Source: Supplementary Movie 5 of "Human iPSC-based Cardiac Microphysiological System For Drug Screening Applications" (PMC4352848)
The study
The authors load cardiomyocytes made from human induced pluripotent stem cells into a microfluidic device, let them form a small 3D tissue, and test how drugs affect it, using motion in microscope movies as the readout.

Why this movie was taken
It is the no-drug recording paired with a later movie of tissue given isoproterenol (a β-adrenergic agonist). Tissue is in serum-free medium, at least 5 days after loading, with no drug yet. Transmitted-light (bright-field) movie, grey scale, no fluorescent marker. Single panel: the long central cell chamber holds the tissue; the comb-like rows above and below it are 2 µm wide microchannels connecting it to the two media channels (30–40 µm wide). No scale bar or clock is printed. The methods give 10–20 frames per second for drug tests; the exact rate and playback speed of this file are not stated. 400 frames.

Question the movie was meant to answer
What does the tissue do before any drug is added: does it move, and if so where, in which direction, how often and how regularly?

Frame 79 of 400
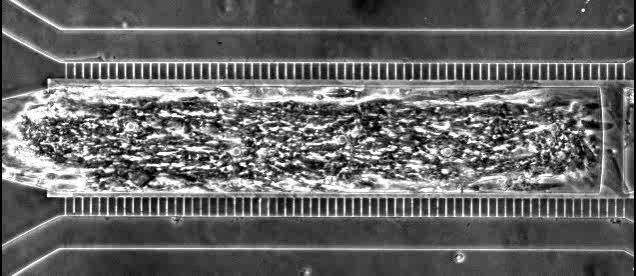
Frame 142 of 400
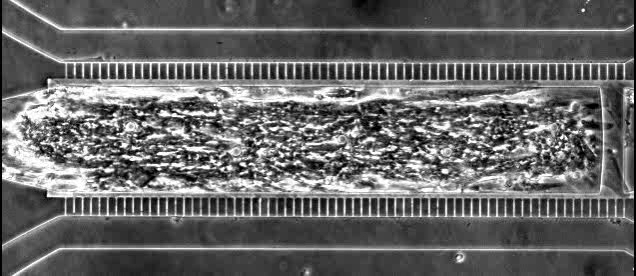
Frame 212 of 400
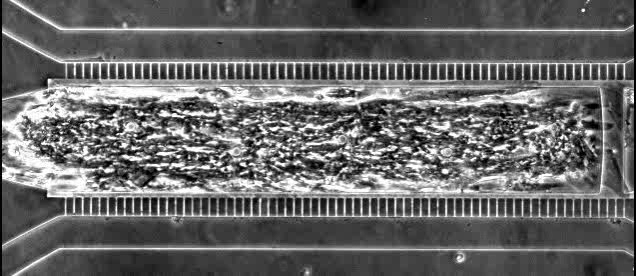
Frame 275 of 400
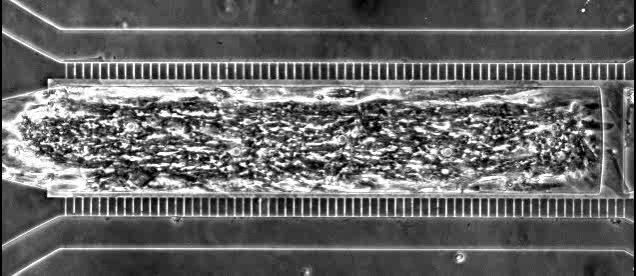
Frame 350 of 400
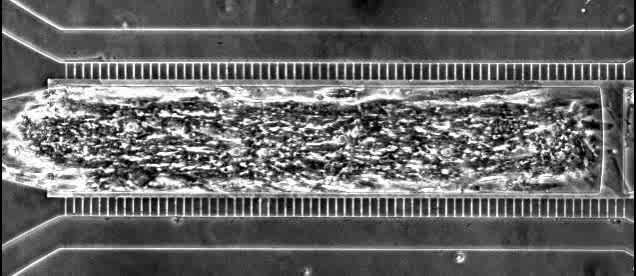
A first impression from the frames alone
The ends peak and begin slipping back while interior cells are still moving inward. Seen: the notes and summary record that both ends start within about a tenth of a frame of each other and complete their travel within about a frame, while cells nearer the middle peak about two frames later, and that this repeats over the beats. A uniformly activated muscle with simple elastic anchors should peak everywhere together, so the segments between ends and interior probably lengthen while the interior still shortens. Inference: late-activated or stronger interior cells stretch the ends, end cells have briefer contractions, or the ends work against a softer load. At a device scale of under a millimetre, two frames (0.1–0.2 s if the methods' 10–20 frames per second apply) would be slow for well-coupled conduction, which favours mechanics or regional differences in contraction duration. The background does not mention this heterogeneity, and a whole-tissue motion readout would average it away.

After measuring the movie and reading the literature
Heart-tissue ends shorten first, then re-lengthen early
In one tiny beating strip of human heart muscle, both ends finish moving inward before the tissue further in does, on all 36 beats counted, and near the left end the muscle re-lengthens while its neighbour is still shortening.

The strip beats along its length, both ends moving inward about every 10.5 frames. The first reader said the ends peak and begin slipping back while tissue further in is still moving inward.

The order is real. In 36 of 36 complete beats the interior is later than its own end, left and right, by about 0.6 frame in displacement centroid, and by 1.2 frames at x=184-216. Peaks differ by 1-2 frames or more. Both ends start within about 0.1 frame of each other. The movie has a compression keyframe every 12 frames; keyframes alone give the same order.

Slipping back during inward interior motion is seen in 30 of 36 beats left and 36 of 36 right when the width is averaged. By halves it is uneven: the lower left shows it in only 8 of 36 and the upper right in 25 or 11 of 36, depending on the interior block.

Local length supports the reader's further inference only on the left. There the segment near the end re-lengthens while the next does not in 35 of 36 beats, in both halves, and the outermost segment exceeds rest length at +3 frames in 36 of 36. On the right the upper half agrees (36 of 36) but the lower half is reversed (0 of 36).

The cause is untested: there is no calcium, voltage or inhibitor recording of this tissue. A strip dragging on its chamber would move at the ends first even if activated uniformly, so the reader's premise is unsafe. A passive drag model fits slightly better than a no-lag one, but gives half the interior shortening and fails near the centre and on the right. I favour drag plus regionally longer or stronger contraction, at about even odds. Slow conduction is unlikely because both ends start together; near-simultaneous calcium in Movie 4 comes from another tissue.

The displacement order returns in Movie 6, apparently the same tissue: 83 of 83 beats left, 79 of 83 right, but strain order only 67 and 46 of 83. It is absent in Movie 3 and unclear in Movies 7 and 8. No independent tissue repeats it.

The source paper averages motion, calls beating homogeneous and maps time-averaged amplitude only. PMC13492994 already treats uneven strain timing as a standard measurement. This is a real but modest new example of a known kind.

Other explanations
1. Regional contraction duration or strength alone, patchy in two dimensions (about 25%). For: opposite strain signs at one time; the upper and lower halves differ, reversed on the right. Against: does not by itself require graded onset delay. Not separable from the favoured reading here.
2. Late interior activation by slow conduction (about 12%). For: 50% rise graded inward from the left. Against: both ends start within about 0.1 frame; at about 1.4 µm/px (Fig. 2a scale bar) and an assumed 10 frames/s the spread would be only a few mm/s; calcium near-simultaneous in Movie 4. Untested in this tissue.
3. Out-of-plane tilt or focus change at the rounded ends (about 10%). For: correlation falls during beats and the left-most tile overshoots rest; bright field cannot exclude it. Against: the order appears in deeper blocks and in both halves on the left.
4. Compression or interpolation (about 3%). Against: keyframes alone keep the order.

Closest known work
Nearest: PMC13492994 (opened in passages). Across 670 human iPSC cardiac microbundles it states that peak strain need not occur in the same frame at all places and defines a strain-peak asynchrony measure. Same: uneven timing of strain in bright-field movies of iPSC heart tissue. Left as new: only the particular ends-first order in a chamber-confined strip and the left-end re-lengthening, in one tissue; not seen in passages read, which were not the whole paper.
PMC10965069 (opened in passages): full-field strain heterogeneity; notes whole-tissue averages lump it; end-first timing not seen in passages read.
PMC13574337 (opened in passages): sarcomeres in single iPSC cardiomyocytes compete in a tug-of-war and are stretched beyond rest late in contraction; similar logic, different scale.
Source PMC4352848: averages only. Stretched compliant ends in isolated muscle strips are recalled from memory; one search did not surface those papers, so this is a lead.

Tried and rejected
Keyframe artefact tested and rejected as the cause. Beat alignment by displacement centroid blurred timing and was replaced (a check by). Automatic beat detection failed on Movie 3 and was redone. No-lag elastic and drag-only models both fall short in detail. My first claim that the strain pattern holds at both ends was narrowed to the left, after the lower right half gave 0/36. Times in seconds are not given because the frame rate is not stated.

